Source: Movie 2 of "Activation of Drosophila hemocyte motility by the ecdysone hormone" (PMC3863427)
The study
The authors take hemocytes (blood cells, mostly macrophage-like plasmatocytes) out of Drosophila larvae and white pre-pupae, culture them, and test whether 20-hydroxyecdysone and its receptor affect their shape, movement and cytoskeleton.

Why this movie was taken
It is part of the basic description of untreated cells. Wild-type (Oregon-R) hemocytes from early third-instar larvae, which have not met an ecdysone pulse in the animal or in culture, lie on a collagen IV matrix. No ecdysone was added. Imaging is brightfield, with no fluorescent marker; single panel. Frames were taken every 15 s; the caption states at least 20 min of filming, but the clock printed in this file runs from 00:00 to 10:00, apparently min:s. Scale bar 10 µm.

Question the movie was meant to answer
What shape do these hemocytes have, what do their membrane edges do, and do the cells change position over time?

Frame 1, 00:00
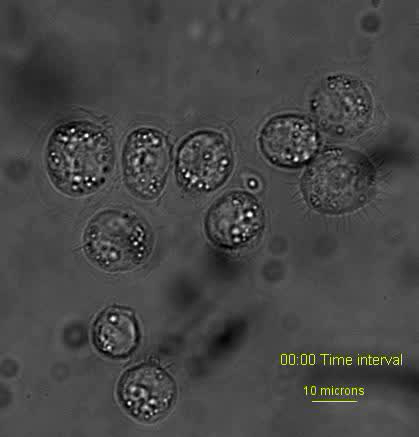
These are plasmatocyte-like hemocytes, the macrophages of the larval blood, settled on collagen IV, a basement-membrane protein they would also meet in the animal. In such cells, integrins generally couple the matrix to actin, and pupal hemocytes need them to migrate (PMC3744071): branched actin pushes out sheet-like lamellipodia, bundled actin extends filopodia, and myosin pulls the rear in. Crawling needs these activities to be polarised, with one edge leading. In the fly, ecdysone at metamorphosis makes hemocytes raise actin dynamics and motility (PMC3812043). These cells predate that pulse, so the movie asks how much shape change, edge activity and displacement they show without it.

At the start, the ten cells are round to slightly oval, about 10–17 µm across, and none has a clear front or tail. They are not all equally spread: the two palest cells, in the cluster of three, look flatter, and the lower one carries a full fringe of fine, hair-like projections, probably filopodia, though retraction fibres would look similar. Other cells bear only a few: the lowest cell has short processes toward the smaller cell above it, and the cell below the largest one has a single hair on its outer side. Thick dark rims elsewhere probably mark rounder, less spread cells. Faint margins may be thin lamellae, but brightfield diffraction also makes halos. The refractile vesicles packed inside are probably lysosomes, phagosomes or lipid droplets, unidentifiable without a marker. Movement cannot yet be judged.

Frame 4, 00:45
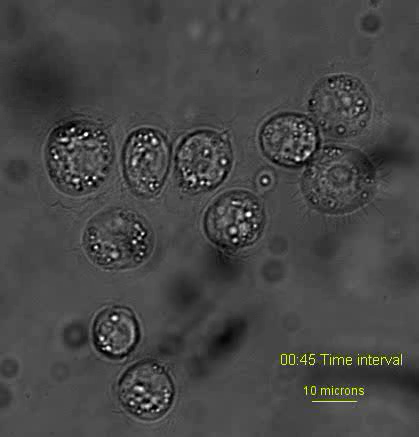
The hemocytes stay anchored while their edges and interiors keep working. Over 45 s each cell keeps its place and its neighbours, with shifts of about half a micrometre at most, whereas the small free particle beside the cell below the third cell of the row moves several micrometres on a wavering path and ends about 3 µm closer to the cluster of three. Fluid drift plus Brownian motion would explain that path. The contrast suggests the cells are held by adhesion, presumably integrins on collagen IV.

Edge changes are local and uncoordinated. The lowest cell loses the small ruffle-like projections at its margin facing the smaller cell within about 15 s, while its rim there advances about 0.5 µm into their place, so the projections were probably absorbed into a spreading edge. By 00:45 the same cell shows a fine hair on its outer side instead. The smaller cell's angular top rounds off, perhaps through local actin turnover and cortical tension. The flat cell's fringe largely persists, so its projections are either stable filopodia or retraction fibres. No cell builds a leading edge.

Inside, refractile vesicles rearrange, most clearly in the lowest cell. Motor-driven transport probably contributes, but focus could also alter which vesicles appear.

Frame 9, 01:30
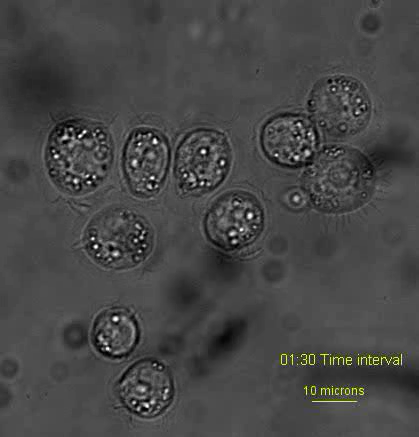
The hemocytes remain anchored while fine processes lengthen around several of their edges, so probing is not special to the flattest cell. The cell below the largest one lengthens the hair already on its outer side, and a new process shows at its lower margin, on the side away from the largest cell, by 01:30. The lowest cell keeps the hair that stood out at 00:45. The largest cell gains clearer hairs in the last 15–30 s, pointing in several directions. Bundled-actin filopodia would explain them, and membrane fibres coming into focus remain possible, but the processes do not all appear together and the field as a whole does not become sharper, so one focus shift is the weaker explanation.

The small peak on the cell at the end of the row of three has flattened to a slight corner by 01:30, probably a local retraction. Cell centres shift by less than a micrometre and no front forms, fitting adhesion and probing on all sides without polarity.

The free particle jumps towards the cluster, lingers, then ends beside the flat cell's margin, about 8 µm away. Filopodia could capture it, but drift explains this equally well; no engulfment is visible.

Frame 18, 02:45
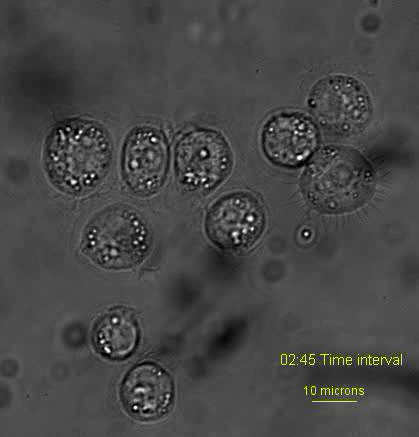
The hemocytes remodel their edges cell by cell without crawling. The cell below the largest one draws its outer margin, where a hair already stood, into a blunt point that persists to 02:45. Local actin-driven protrusion could make it, as could membrane pulled taut against an adhesion; its vesicles stay about as numerous on that side. From its opposite lower margin the same cell grows a branched process about 4 µm long, clear by 02:15. Protrusions on two sides at once, with the body still, are not polarity.

Elsewhere, a small leaf-like fold, probably a ruffle, rises at the top of the gap between the middle and third cells from about 02:00 and comes to sit on the middle cell's shoulder. The smaller cell raises short folds on its upper margin. The lowest cell rounds off, loses its side hair and draws its margin back about 0.6 µm from the smaller cell; faint lines left in that gap may be thin membrane or retraction fibres. The largest cell's hairs fade while the flat cell's fringe stays crisp. Such opposite changes favour independent turnover over one focus shift, though the cells may sit at different heights.

The free particle stays at the flat cell's margin until about 02:15, then leaves and ends about 8 µm from where it stood at 01:30, so contact did not become stable capture.

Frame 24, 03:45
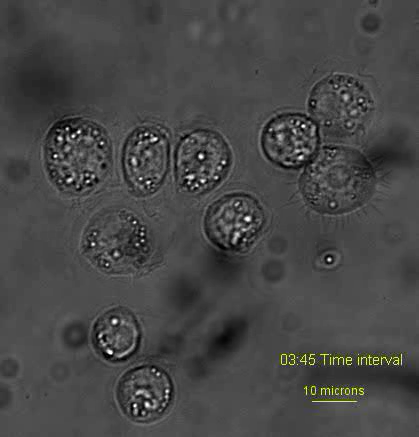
The hemocytes retract protrusions as readily as they make them, so remodelling still produces no travel. The cell below the largest one keeps its blunt point at 03:15, then almost loses it by 03:45 without the body following, so it was a temporary protrusion rather than an emerging front. On its far side the branched process persists, now about 5 µm long, and a faint outline begins to show beyond the old rim there. As the dark rim fades, the cell is probably flattening, with thin lamella spreading on the side where the process stands, although a change in that cell's height could also soften the rim.

The leaf-like fold between the middle and third cells curls over by 03:15 and lies flat along the middle cell's shoulder by 03:30, consistent with a short-lived ruffle folding back and being reabsorbed. Fine processes become clearer on the upper flat cell, while its neighbour's fringe persists, so some projections outlast nearby folds.

The lowest cell draws its margin a further 0.5–1 µm away from the smaller cell, still without a front, while faint arcs remain in the gap. That looks more like local retraction above a thin attached edge than movement of the whole cell.

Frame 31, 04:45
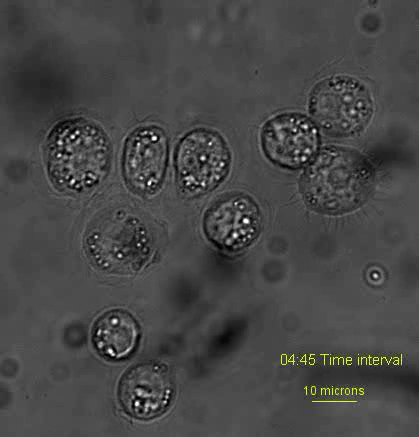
The hemocyte below the largest cell keeps spreading while anchored, and it pulls in the process on its far side. Its rim is now faint, with a thin outline reaching about 3 µm beyond the earlier rim on that side, and refractile vesicles set around a clearer centre, probably the nucleus. This fits thin lamella spreading around a thicker cell body, though diffraction halos may add to the margins. The branched process that had stood out from the lower margin thickens into a dark fold by 04:15, then shortens and comes to lie closer to the body by 04:45. It is probably a ruffle: actin-driven membrane that lifts and folds back instead of holding to the matrix, carried inward by retrograde flow. The cell body does not follow it.

The lowest cell moves its near margin 0.5–0.6 µm back toward the smaller cell as the rim there softens, and a small fold shows on its opposite side from about 04:15. This weakens the earlier ideas of steady repositioning or passive settling and favours reversible shape change around a fixed footprint.

The dark-rimmed cell of the cluster shows its first short spikes on its free side. The fringe on the flat cell persists, whereas the free particle drifts about 10 µm farther from it, uncaptured.

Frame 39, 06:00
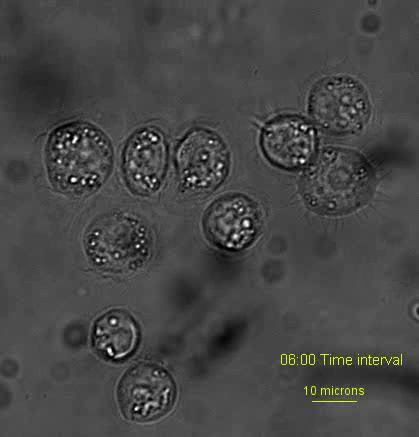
The hemocytes shift their edge activity from one cell to another while staying anchored. In the cluster of three, the dark-rimmed cell, which had shown only short spikes, pushes out straight processes on its free side, away from both neighbours. They begin around 05:15, stand out by 05:30 and reach about 3 µm at 06:00. Bundled-actin filopodia would explain them, though a narrow ruffle seen edge-on could look similar. Meanwhile its side facing the two flat cells straightens, as if pressed or adhering there. The cell body does not follow its processes.

The cell below the largest one loses its far-side fold gradually after 05:15, and the wide outline there grows fainter, so the spreading I described earlier has not clearly continued. Wavy lines appear instead along its lower margin from about 05:30, so ruffling has probably moved round the edge. The largest cell raises a fine process on its outer side by 06:00.

The third cell of the row becomes angular beside its middle neighbour, and its vesicles crowd toward the lower and far sides, leaving a smooth area behind the angular edge. Local cortical contraction or uneven adhesion could do this. The largest cell shifts by less than about 1 µm, without forming a front.

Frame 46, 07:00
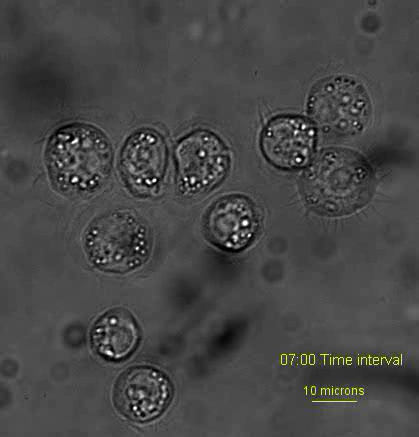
The hemocytes keep deforming locally without crawling, most clearly the third cell of the row. Its side facing the middle neighbour goes from angular to slightly hollow by 06:30 and stays so, with the smooth zone behind it and vesicles along the lower and far edges. Cortical actomyosin pulling between adhesion points could explain this. The middle cell is active at the same place: a faint outline shows around its shoulder, fine streaks cross the gap, and a clear lobe stands out at its lower end, so thin processes probably bridge the cells and could pull or push on the hollowing side.

The dark-rimmed cell in the cluster of three changes its processes: the short, sideways-pointing ones give way by 06:45 to thinner ones pointing more upward, nearer the upper flat cell. They may be new filopodia or the old ones swung around; either makes a static fold less likely.

The cell below the largest one smooths its ragged lower margin, probably by reabsorbing small ruffles. The lowest cell comes closest to a directed step: one side advances about 0.9 µm while the opposite side draws in about 0.5 µm, with a vesicle-poor crescent in front and vesicles gathered behind. This resembles brief polarity, but one step below a micrometre is not yet migration.

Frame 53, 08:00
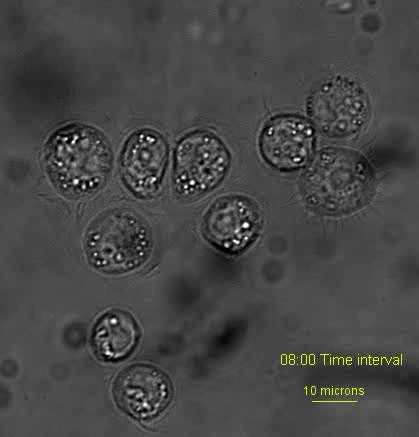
The hemocytes keep trading local deformations while staying put, and the third cell of the row now reverses its own. Its hollow side facing the middle neighbour fills out gradually and is nearly straight by 08:00. This fits relaxation of a local cortical contraction, or release of an adhesion; a lasting dent made by the neighbour is less likely. The smooth zone behind that side stays poor in bright vesicles even as the edge fills out, so it may be the nucleus rather than a space made by the hollow.

The lowest cell ends its sideways advance: the side that led at 07:00 holds still. It raises a pointed fold on the side away from the smaller cell, faint at 07:00 and clear by 07:30. Its body edges about 0.5 µm the opposite way, so the fold, probably a ruffle, is not leading it. The cell below the largest one also grows a new fold at its lower outer margin, showing that ruffling recurs there.

Wispy processes appear under the largest cell from about 07:15–07:30, while the dark-rimmed cell's thin processes dwindle to about one. Filopodial turnover could explain both, though height or focus may affect such fine structures.

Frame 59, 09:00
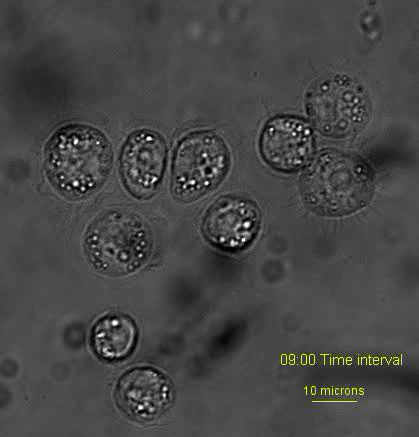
The hemocytes resorb several protrusions and round off, still without crawling. The lowest cell's pointed fold lasts past 08:30, then is gone by 09:00. Its body shifts less than 1 µm toward the fold's former side, too little to make that ruffle a leading edge. The smaller cell beside it also becomes rounder, and the cell below the third cell of the row loses its blunt lower corner. Cortical tension could smooth them all once local protrusions or adhesions give way.

The third cell bulges slightly toward its middle neighbour, yet the smooth zone behind that side remains poor in vesicles. The same zone behind a hollow, a straight and now a bulging edge argues against the contraction having cleared it, and supports a nucleus with vesicles excluded around it.

The upper flat cell loses its beaded dark margin and its vesicles gather on one side, probably with slight further flattening, though focus could contribute. The cell below the largest one reduces its fold to short, ragged processes, while the lower flat cell's fringe persists.

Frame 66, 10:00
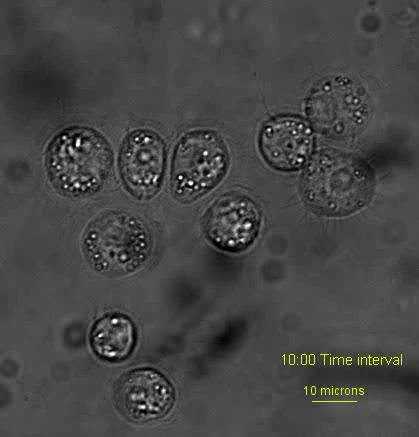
The hemocytes end the recording as they began, anchored and without a leading edge, while their margins keep turning over. In the cell below the largest one, the ragged processes at the lower outer margin disappear between 09:15 and 09:30, and a smooth, faint margin 2–3 µm wide takes over on that side and lasts to 10:00. The ruffle has probably settled into a thin lamella on the collagen, though diffraction may widen the margin. The cell body does not follow. A straight process stands in the gap between this cell and the largest one around 09:15–09:30 and fades by 10:00.

The largest cell no longer carries the small loop of membrane at its lower outer edge and becomes slightly rounder, probably through resorption under cortical tension. The lowest cell's dark rim fades on the side that advanced around 07:00, probably as that edge thins and spreads again. The dark-rimmed cell keeps a single fine process a few micrometres long, and the lower flat cell keeps its fringe. Vesicles disperse in both flat cells, consistent with motor-driven transport or cytoplasmic flow.

Over ten minutes, every cell keeps its neighbours and ends within about 1 µm of where it began. The untreated cells can therefore remodel actin-rich edges without sustained polarity, but this movie alone cannot show that missing ecdysone is the reason.

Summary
Plasmatocyte-like hemocytes generally crawl when actin protrusion, integrin adhesion and myosin contraction are polarised together. In these cells, probably never exposed to an ecdysone pulse, protrusion and retraction remain local and reversible. Ten round to oval cells begin unpolarised, some flatter than others, and several already carry fine processes. The cell below the largest one makes a blunt point by 02:45 and nearly loses it by 03:45; on its far side a branched process, clear by 02:15, becomes a ruffle by 04:15 and is drawn in as thin lamella spreads. Later folds there give way to a smooth margin after 09:15. The third cell of the row hollows beside its neighbour by 06:30 and refills by 08:00. The lowest cell comes nearest to polarity: one side advances about 0.9 µm between 06:00 and 07:00 while the other draws in, then it stops. Its pointed fold comes and goes between 07:30 and 09:00. Cells end within about 1 µm of their starts. Three small background specks drift together by about 0.7 µm; without that shared stage drift, every cell stays within about 0.8 µm.

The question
The hemocytes stay round to oval, about 10–17 µm across, without a persistent front or rear. Their edges carry fine, filopodia-like processes and transient folds or ruffles. Frames 02:45, 04:45 and 08:00 show these best, while 10:00 shows several margins smooth again. Every cell keeps its neighbours and none crawls away.

The movie answers clearly for shape and lack of migration over these ten minutes, and partly for edges, because brightfield cannot firmly separate filopodia, retraction fibres, lamellae and halos. It is very probably Movie 2: the files on either side of it match Movies 1 and 3. In the apparent Movie 3, prepupal hemocytes spread broad, ruffling lamellae with thick processes, which these cells lack, and their bodies move up to about 4 µm in ten minutes and 7 µm in twenty. Edge form therefore separates the two more sharply than travel. This file cannot cover the 20 min in the caption, or show that absent ecdysone causes the immobility.

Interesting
1. The lower flat cell keeps its fringe for ten minutes, whereas folds on other cells disappear within minutes. Its projections may be stable adhesive filopodia or retraction fibres. I am confident of the persistence, not the identity. Live actin and membrane markers, with integrin labelling, could distinguish them.

2. The three clustered hemocytes stay together throughout, and from about 05:15 the dark-rimmed one has a straightened side against its neighbours. Migrating embryonic hemocytes repel one another when their lamellae meet, but not on meeting the lamella of a static cell (PMC4398973). These larval cells may lack that response, or may simply be too static to trigger it. I am sure of the arrangement, but unsure whether the clustered membranes touch. Membrane labels and collisions between motile, ecdysone-treated cells would test this.

3. The free particle stays at the flat cell's margin from about 01:30 to 02:15, then drifts off without visible uptake, leaving the field around 06:00 on a path biased in one direction. Contact may have failed, the particle may not have been recognised, or fluid flow may have carried it past. Confidence is low from one particle at unknown height. Opsonised and plain beads, imaged in three dimensions with and without ecdysone, would separate contact, binding and engulfment.

